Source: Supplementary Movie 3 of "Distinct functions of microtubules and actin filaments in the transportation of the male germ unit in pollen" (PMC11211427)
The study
The authors image living Arabidopsis thaliana pollen grains and pollen tubes, using fluorescent markers, inhibitors and mutants, to study how the cytoskeleton relates to transport of the male germ unit, which consists of the vegetative nucleus (VN) and two sperm cells.

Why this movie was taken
It follows microtubules and the VN together in one growing pollen tube in culture, with no inhibitor treatment mentioned. Magenta (top) is mCherry-MBD, the microtubule-binding domain of MAP4, which labels microtubules. Green (middle) is H2B-GFP, a histone marker expressed from the pollen promoter Lat52, which labels the VN. The bottom panel is the merge. The sperm cells are not labelled. The authors added arrowheads at the leading edge of the VN and arrows at its trailing edge. Confocal imaging; the printed clock runs from 0 to 870 s, apparently about 30 s per step (interval not stated for this movie). Scale bar 10 µm.

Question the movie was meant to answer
How does the VN move and change in a growing pollen tube, and how are microtubules arranged relative to it over time?

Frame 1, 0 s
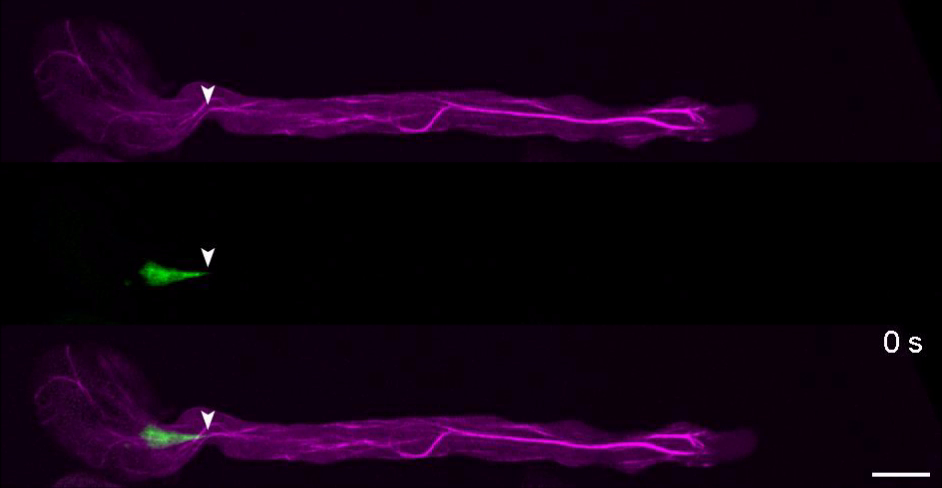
A pollen tube is a single tip-growing cell, the vegetative cell, and its job is to carry two sperm cells to an ovule. The sperm travel as cargo, usually tethered to the vegetative nucleus (VN), and together they form the male germ unit. In Arabidopsis the VN normally leads. In other work, actin and myosin drive most organelle streaming and supply vesicles to the tip, while the role of microtubules in nuclear transport is less settled. This movie asks whether the VN's path and shape relate to the microtubules around it.

At the start, the tube is already roughly 95 µm long, but the VN is still at the grain end, entering the narrow neck where the tube emerges. Its H2B-GFP-labelled chromatin is about 12 µm long, broad behind and drawn to a point in front, as if the front were being pulled or the nucleus squeezed to fit; one frame cannot separate these. mCherry-MBD shows microtubules curving through the grain, converging at the neck and running lengthwise along the tube. The VN's tip lies in line with these converging strands, though overlap does not prove attachment. Thick bundles in the distal shank stop about 9 µm short of the apex, leaving only diffuse signal there. The sperm are unlabelled, so their position is unknown.

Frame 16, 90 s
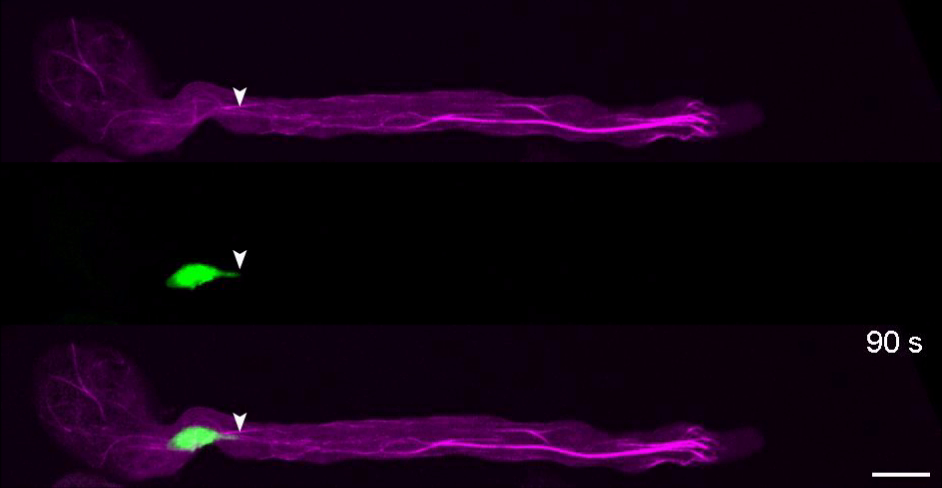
The VN is working its way into the neck like an inchworm, its two ends moving out of step. Its front reaches ahead about 3 µm by 30 s, slips back about 1 µm by 60 s as the nucleus shortens and rounds, then sends out a thin, roughly 4 µm projection by 90 s. The rear advances throughout, leaving the VN about 5 µm further on, and a faint chromatin speck that trailed the body is no longer separate by 60 s, probably drawn back in. A narrow extension ahead of a broad body suggests pulling at a small site on the front, with the body resisting in the constriction, though cytoplasmic flow could contribute.

The tip grew only about 1 µm, so growth alone cannot account for the VN's advance. Lengthwise microtubules still lie along the projection, a possible track or guide, but actin is unseen. The array itself is dynamic: the bent mid-shank bundle straightens and the subapical ends splay into several branches. The total H2B-GFP signal nearly doubles within 30 s as the nucleus's bright outline enlarges; compaction would concentrate signal without adding to it, so more of the VN has probably come into the focal plane.

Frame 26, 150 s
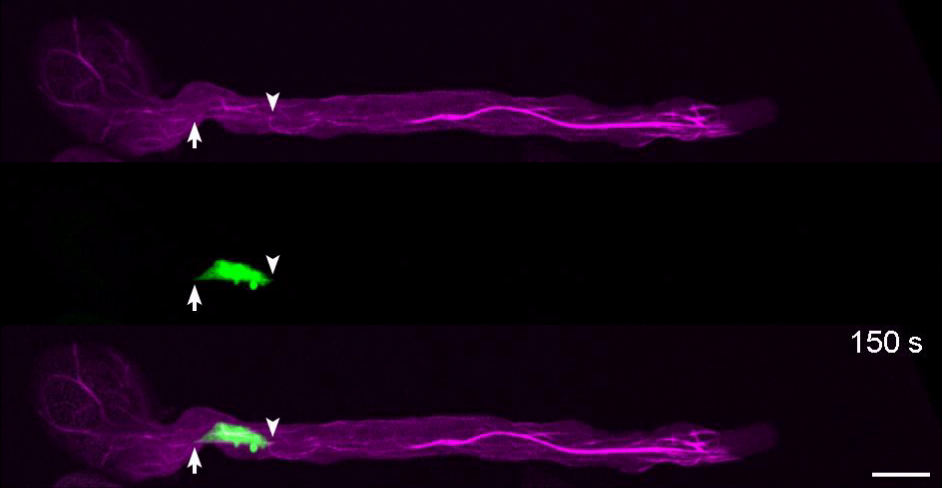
The VN is now passing through the neck, its body catching up with its leading projection. The front advances about 5.5 µm and the rear slightly less, roughly 5 µm/min, with most of the gain before 120 s. By then the projection is shorter and lobed at its base, and by 150 s the broad chromatin mass has filled most of it. The rear, blunt at 90 s, is now a faint tapered tail. This fits a soft nucleus pulled forward against drag behind, perhaps from the constriction or tethered sperm, though the sperm are unseen. The small rounded lobes could mark local pulling sites or bulging under squeezing.

A lengthwise mCherry-MBD strand overlaps the VN from tail to front, strengthening the spatial association without showing that microtubules generate force. Farther along, the thick bundle bows out about 10 µm nearer the tip than the bend that straightened earlier, so a new stretch is bending rather than the old bend returning; streaming or compression could do this. The tip grows only about 2 µm, so the VN is gaining on it.

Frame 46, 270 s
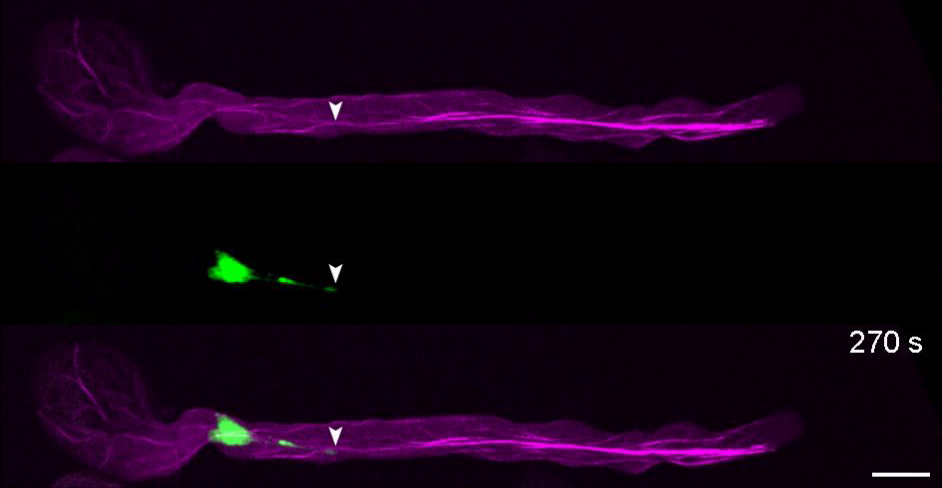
The VN is now being drawn out from its front while its body stays put. Its rear tail retracts by 210 s, then the body stalls just past the neck and becomes shorter and broader, its front edge even slipping back about 2 µm. Meanwhile, the foremost chromatin advances about 11 µm, half of that in the last 30 s. Faint H2B-GFP between the beads suggests one stretched nucleus rather than shed fragments. The middle bead barely moves after 240 s as the leading end runs on, consistent with localized pulling rather than flow carrying the whole nucleus. The body has largely cleared the narrowest point, so constriction alone explains the stall less well; a rear tether or anchorage is possible.

The thread follows lengthwise microtubules, a plausible guide, though unseen actomyosin could supply the pull. Distally, splayed ends gather into a straighter bundle reaching within about 6 µm of the apex. The tip grows 4–5 µm, so only the VN's leading end is gaining on it, not its body.

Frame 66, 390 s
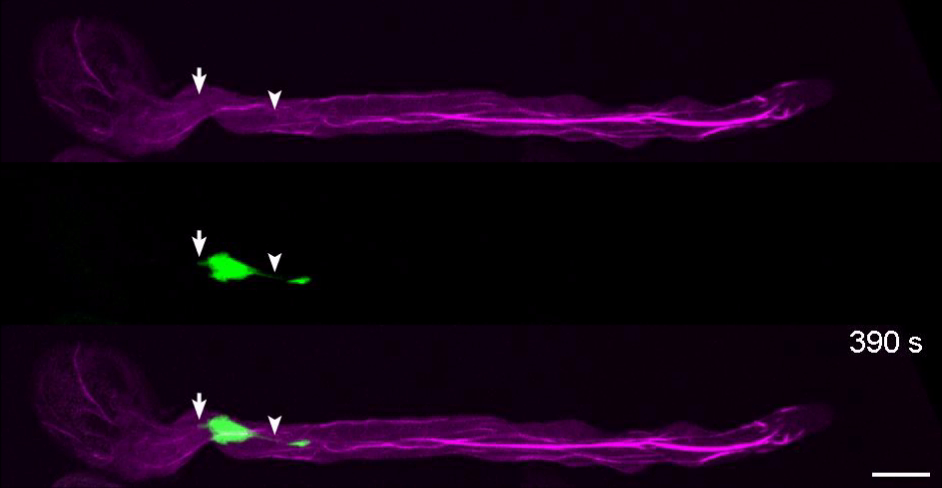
The VN is losing its forward reach and drawing its extended chromatin together, as if the pull on its front has slackened or slipped. The foremost chromatin gains about 2 µm by 300 s, then falls back about 7 µm by 390 s. Meanwhile the bright middle bead moves forward about 5 µm by 360 s before slipping back. This opposed motion argues against simple bulk flow and fits elastic recoil with chromatin redistributing inside one stretched envelope, though bead identities are uncertain.

The body barely moves, but from 360 s a tail about 1–2 µm long points back toward the grain. Opposing pulls could explain it, perhaps through sperm tethering; in other work, LINC-complex proteins on the VN envelope are needed for its normal transport.

A lengthwise microtubule strand still runs across the body and toward the thread, so reversal does not require that alignment to be lost. The tip grows about 5 µm as the subapical bundle splays into curved ends, widening the gap to the VN's front.

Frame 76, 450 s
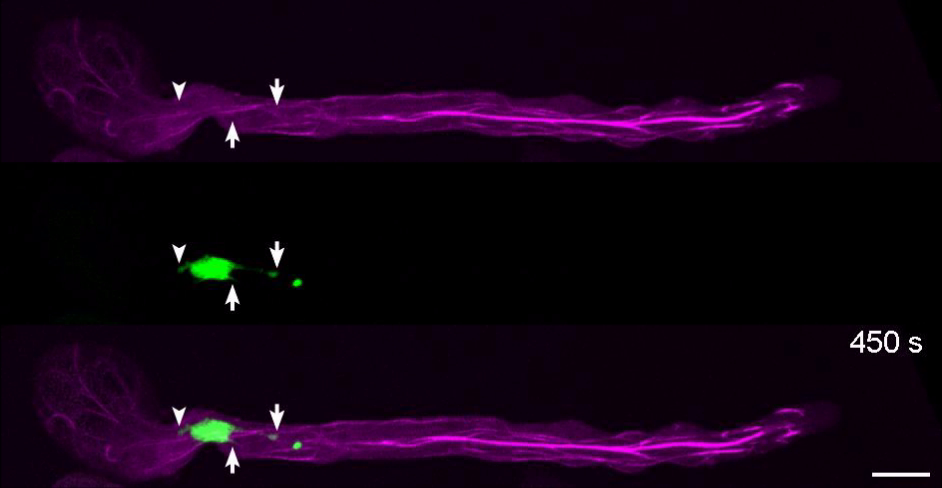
The VN has reversed: its body is moving back through the neck toward the grain, now led by its grain-side end. The body shifts about 3 µm over 60 s. Its rear edge absorbs the earlier tail by 420 s, then puts out a new beaded tail about 2 µm long by 450 s. The authors' arrowhead now marks this grain-side end as leading.

The far bead rounds up but holds its place, so the body is moving away from it. Elastic recoil alone, which I favoured earlier, would pull the two together, so a grainward force on the body is likely, though backflow could contribute. A barely detectable H2B-GFP thread still runs toward the far bead at 420 s and can no longer be seen by 450 s, so the link has either thinned below detection, emptied of chromatin or parted. Chromatin meanwhile pools in a small new bead on the forward thread, and a fine prong lags beneath, suggesting several trailing attachments.

Lengthwise microtubules still cross the body and neck, so they could guide movement either way without setting its direction. The tip hardly grows.

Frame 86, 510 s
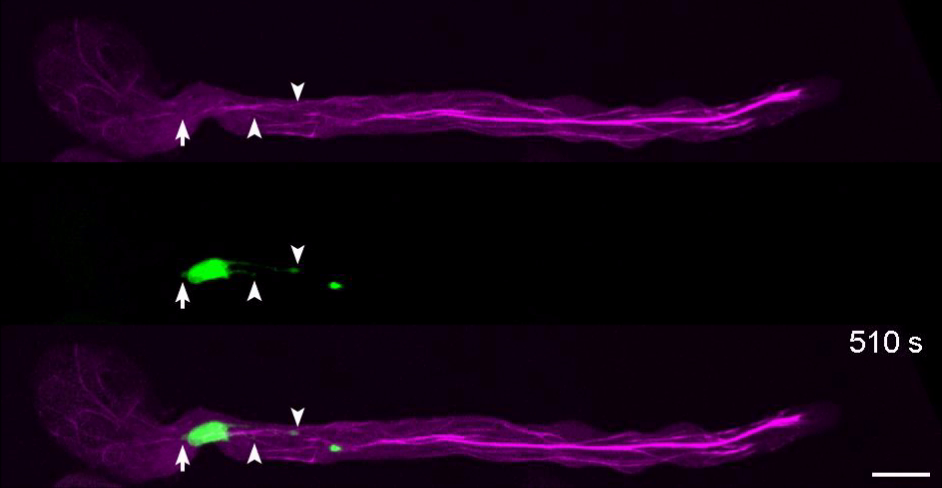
The VN has switched direction again and is now led by its tube-side extensions, after a short phase of being stretched both ways. By 480 s the grain-side tail reaches about 2 µm farther back and the body follows, while the small forward bead advances about 3 µm. By 510 s the tail retracts about 2.5 µm, the body recovers about 1 µm, and the lower prong extends roughly 3–4 µm.

The two ends moving apart argue against uniform flow. They suggest competing local pulls, with the grainward one then weakening or letting go, although streaming lanes running in opposite directions could do the same. The prong I called a trailing attachment now leads, so such sites may serve either direction. The far bead moves about 6 µm tipward, nearly all of it after 480 s, while the small bead gains only about 1 µm. With no visible H2B-GFP link, the far bead may be moving independently, carried by a motor or by streaming, and its continuity with the VN is doubtful.

The upper thread lies along a lengthwise microtubule strand, again consistent with guidance; the motor remains unseen. Splayed subapical ends gather into a straight bundle, while the tip barely grows.

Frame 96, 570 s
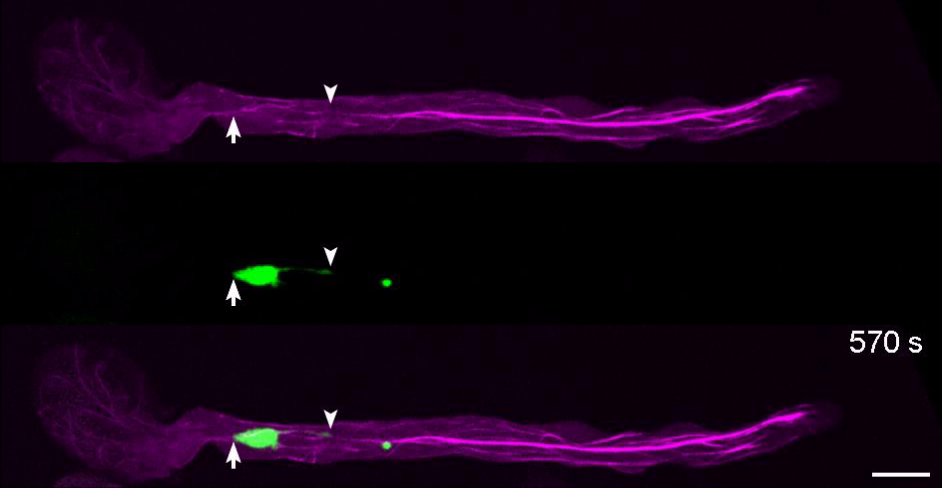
The VN has won its tug of war: the whole body now travels tipward, its fastest sustained advance so far, and leaves the neck behind. The body moves about 8–9 µm in 60 s, at a similar pace in both halves. Its grain-side tail is absorbed by 540 s, consistent with release of the grainward pull, but by 570 s the rear tapers again, suggesting drag behind it.

The bead on the upper thread advances only about 6 µm, so the thread shortens as the body catches up. The lower prong is reduced to a stub by 570 s, overtaken or reeled in. The far bead keeps pace with the body, about 9 µm, keeping an unseen link plausible, though shared streaming would also explain it.

Lengthwise microtubules still cross the body and thread, and the far bead reaches the start of the thick shank bundle, consistent with guidance. The tip barely grows, so the VN body is gaining on it.

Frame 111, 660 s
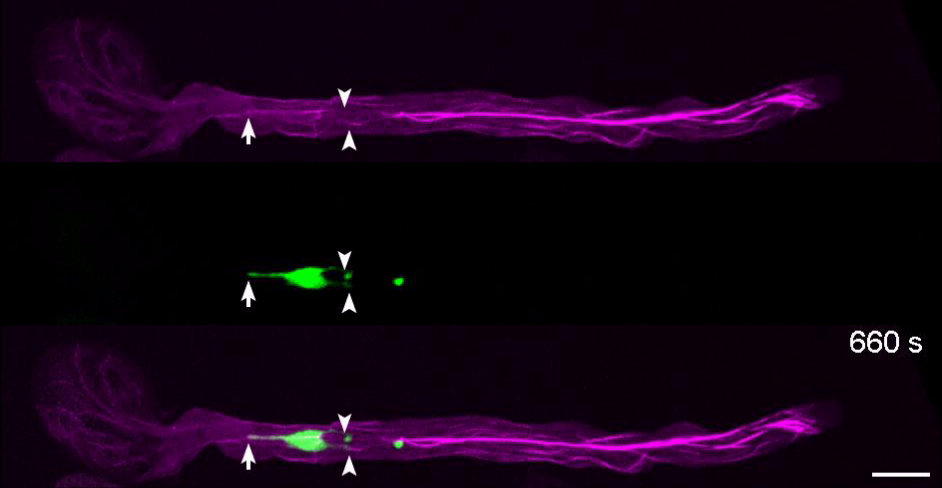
The VN body keeps travelling tipward at 5–6 µm/min, but its rear now holds back, so the nucleus trails a thin chromatin tail. The body gains about 8–9 µm in 90 s, while the tail's end gains only about 2–3 µm, barely moving between 600 and 630 s. The tail reaches about 6 µm, which suggests local attachment or drag behind, perhaps from the unseen sperm, even though the VN is well clear of the neck.

In front, the small bead jumps about 4 µm by 600 s, slips back slightly, then nearly holds while the body closes on it. This fits a body hauled toward a forward anchor, or elastic shortening of the thread. By 660 s the lower prong has extended beside it, giving two leading points. The far bead moves only about 2 µm, weakening my earlier idea of shared streaming.

A lengthwise microtubule strand overlaps the tail and body, consistent with guidance. The subapical bundle splays again while the tip barely grows.

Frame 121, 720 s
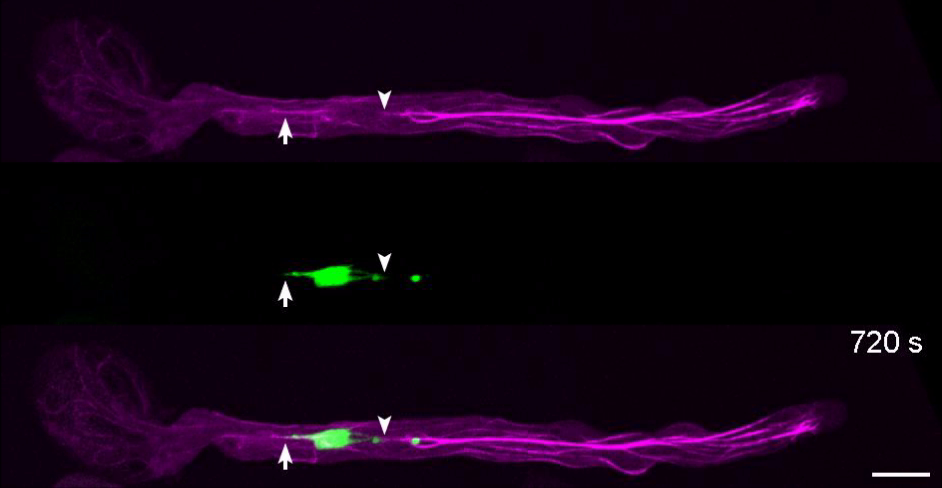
The VN is creeping tipward like an inchworm again: its front advances first and its rear then lets go. The small leading bead moves about 3 µm by 690 s, ahead of the body (about 2 µm) and the tail's end (about 1.5 µm), so the nucleus lengthens. By 720 s the bead gains only about 1 µm more, while the tail's end jumps nearly 5 µm and the body about 3 µm. This sequence fits a forward pull stretching the envelope until a rear attachment or drag gives way, although the sperm remain unseen.

The upper and lower prongs converge at the bead, and a single faint point now leads, so the two extensions probably joined a common path rather than pulling independently. The far bead moves about 3 µm, less than the VN, and still shows no H2B-GFP link.

A lengthwise microtubule strand still overlaps the tail and body, and the far bead sits where the thick bundle forks, consistent with guidance. The tip gains only about 1 µm.

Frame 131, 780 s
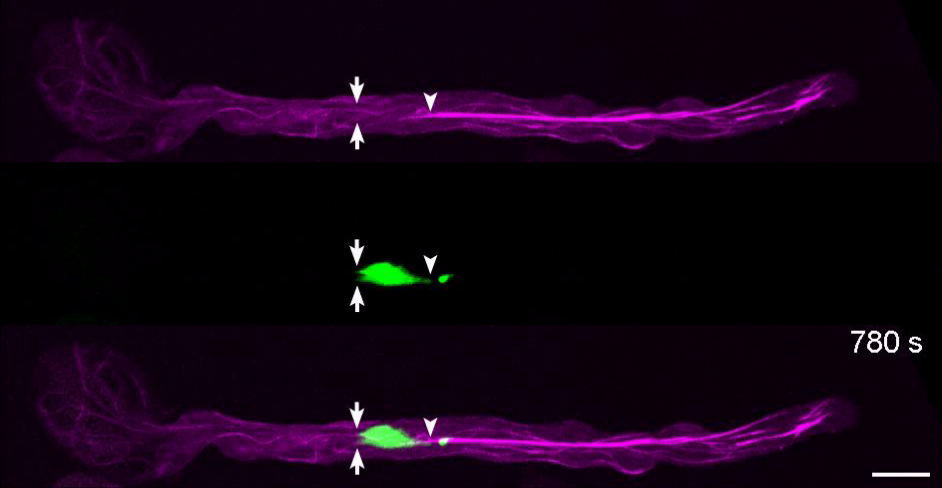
The VN has pulled its rear in and become compact, and it now makes one of its fastest advances as a shorter, streamlined nucleus. Its rear end advances about 12 µm, the body about 9 µm and its leading point about 8 µm, so its marked length falls from about 17 to 13 µm. The long tail is absorbed by 750 s, as expected once rear attachment or drag eases, and the body then covers about 5.5 µm in 30 s. By 780 s the rear shows two short points, perhaps separate sites of drag, and the front has merged into one tapered point.

The far bead moves only about 1 µm, then about 4 µm as it stretches a short projection tipward. It therefore appears deformable and locally pulled too, but a dark gap, now only about 1 µm, still separates it from the VN.

The VN's point reaches the grainward end of the thick microtubule bundle, whose fork has closed into one straight strand. This strengthens the guidance idea, though the motor remains unseen. In the basal shank just vacated, a strand that was straight at 720 s begins to bend, so the array behind the VN slackens or is pushed as it leaves. The tip grows only about 2 µm.

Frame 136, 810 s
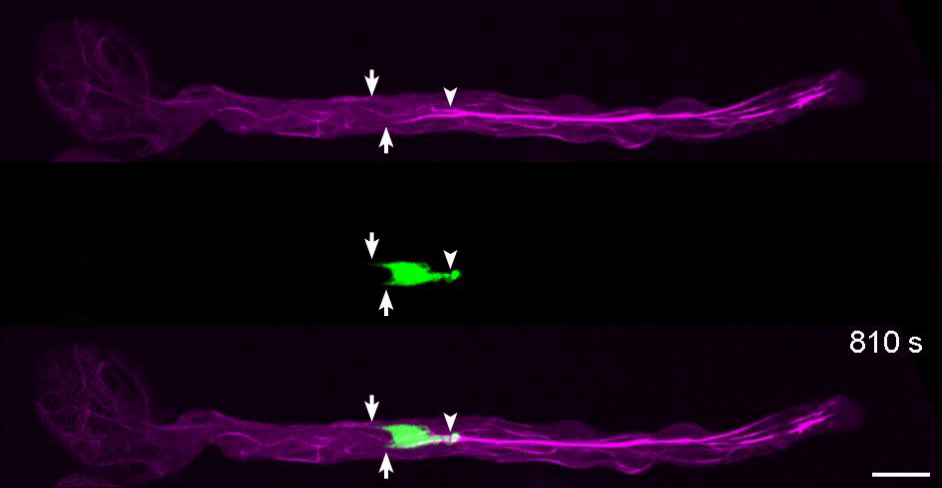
The VN is closing on the detached-looking bead ahead of it while its rear divides into two trailing horns. The body and the marked leading point each move about 3.5 µm, roughly 7 µm/min, but the far bead gains only about 2 µm. The dark gap has gone, and a beaded neck of chromatin now meets the bead. This supports the bead having been part of one stretched nucleus, joined by a link too thin or chromatin-poor to see, though mere contact would look similar.

The two short rear points have separated: the lower advances about 5 µm and the upper only about 2.5 µm, leaving a concave rear edge. This suggests uneven drag or attachment at two sites near the tube's flanks. An unlabelled sperm cell or vacuole could also occupy the hollow.

A microtubule strand overlaps the lower body and neck and runs into the thick bundle at the bead, again consistent with guidance. The tip grows only about 1 µm.

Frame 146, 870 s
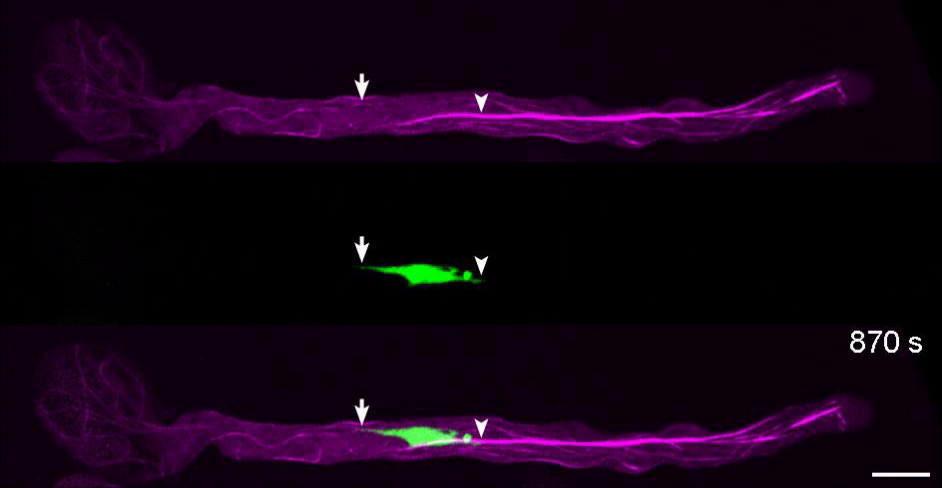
The VN is again being stretched both ways, ending the movie long and thin rather than compact. By 840 s its body advances about 2 µm while the upper tail's end moves about 3 µm grainward. Drag alone would not move it backward, so a separate grainward pull or local backflow is likely, unless chromatin is spreading back into an envelope extension too chromatin-poor to see before. The tail then recovers about 1.5 µm, but the body now gains less than 1 µm. The lower horn moves tipward and merges into the body.

At the front, the bead advances only about 1 µm per step, but a faint new point extends beneath it by 870 s, bringing the marked length to about 20 µm. The bead is notched off from the body on one side, yet bright chromatin bridges them along the other. It has stayed joined since 810 s, which favours a lobe of the same nucleus over a fragment passing by.

The thick microtubule bundle now extends grainward beneath the body and continues ahead of the leading point, while the upper tail lies off it near the flank. This fits the bundle guiding the front, with rear pulling elsewhere. Over the movie, the VN advanced by stretching, reversing and recoiling along a lengthwise array that persisted ahead of it but became wavy in the basal shank behind; what powers the VN remains unseen.

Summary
The pollen tube is one tip-growing cell that must carry its vegetative nucleus (VN), usually with two sperm, toward the ovule. Here the VN moved as a soft body under changing, unequal forces at its two ends. It squeezed through the grain neck by 150 s, sending a narrow projection ahead of its body. By 270 s the body had stalled while beaded chromatin reached far down the tube, then partly fell back by 390 s. At 420–480 s the body reversed toward the grain. From 510 s it travelled tipward, averaging about 6 µm/min but ranging from under 1 to about 11, with repeated front extension, rear tail formation and recoil, and ended stretched at 870 s. Overall the body advanced about 45 µm while the tip grew about 20 µm. Transport was not locked to growth: the tip extended at about 2 µm/min from 120 to 420 s, mostly while the body was stalled, and barely grew from 420 to 660 s, when the body first reversed and then began its long run. Lengthwise microtubules persisted ahead of the VN, though bundles bent, splayed and regathered, and basal strands became wavy after it left. The motors, actin and sperm were not visible.

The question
The movie answers this partly. It shows clearly that VN movement is discontinuous and reversible and comes with large shape changes: a thread at 270 s, grainward movement at 450–480 s, extensions at both ends at 510 s, a compact form at 780 s and a drawn-out form at 870 s. Lengthwise microtubules often overlap the VN or its extensions, and by 870 s the VN's front lies along the thick bundle. However, such lengthwise strands are present during advance, stall and reversal, so alignment alone does not set direction. Guidance is plausible, but this movie alone cannot show contact, force generation or necessity. The study's oryzalin-washout movie adds one correlation: the VN stays at the grain end at first, makes beaded back-and-forth excursions while visible strands are mainly distal, then runs down the tube as its front meets re-formed strands. That suggests microtubules aid sustained travel more than local deformation.

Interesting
1. A chromatin bead stays ahead of the body with a link barely detectable at 420 s and unseen from about 450 s, then joins it by 810 s and remains joined to 870 s. It may be a lobe on a chromatin-poor envelope bridge, or a detached fragment that was recaptured. I moderately favour the lobe. A nuclear-envelope marker and photobleaching of a diffusible nuclear protein would test continuity.

2. The two ends sometimes move apart (480 s, 840 s), suggesting opposing local pulls, perhaps from motors at the envelope or a sperm tether. I am fairly confident that the motion is not uniform flow, but unsure of the source; in a companion movie vesicles stream with the VN whether it moves forward or backward, so opposed streams remain possible. Myosin XI-i, which acts at the envelope in leaf and root nuclei, is dispensable for pollen VN movement (PMC4765795), so other myosins and kinesins are better candidates. Sperm and actin markers, laser cutting of the tail, and LINC-complex, kinesin or other myosin mutants would help.

3. Subapical microtubules alternate between gathered (270, 510 s) and splayed (390, 660 s). This may reflect changing crosslinking, or bending by growth or streaming. Confidence in a regular cycle is low. Faster volumetric imaging with growth-rate and actin measurements, and bundling-protein mutants, could test it.

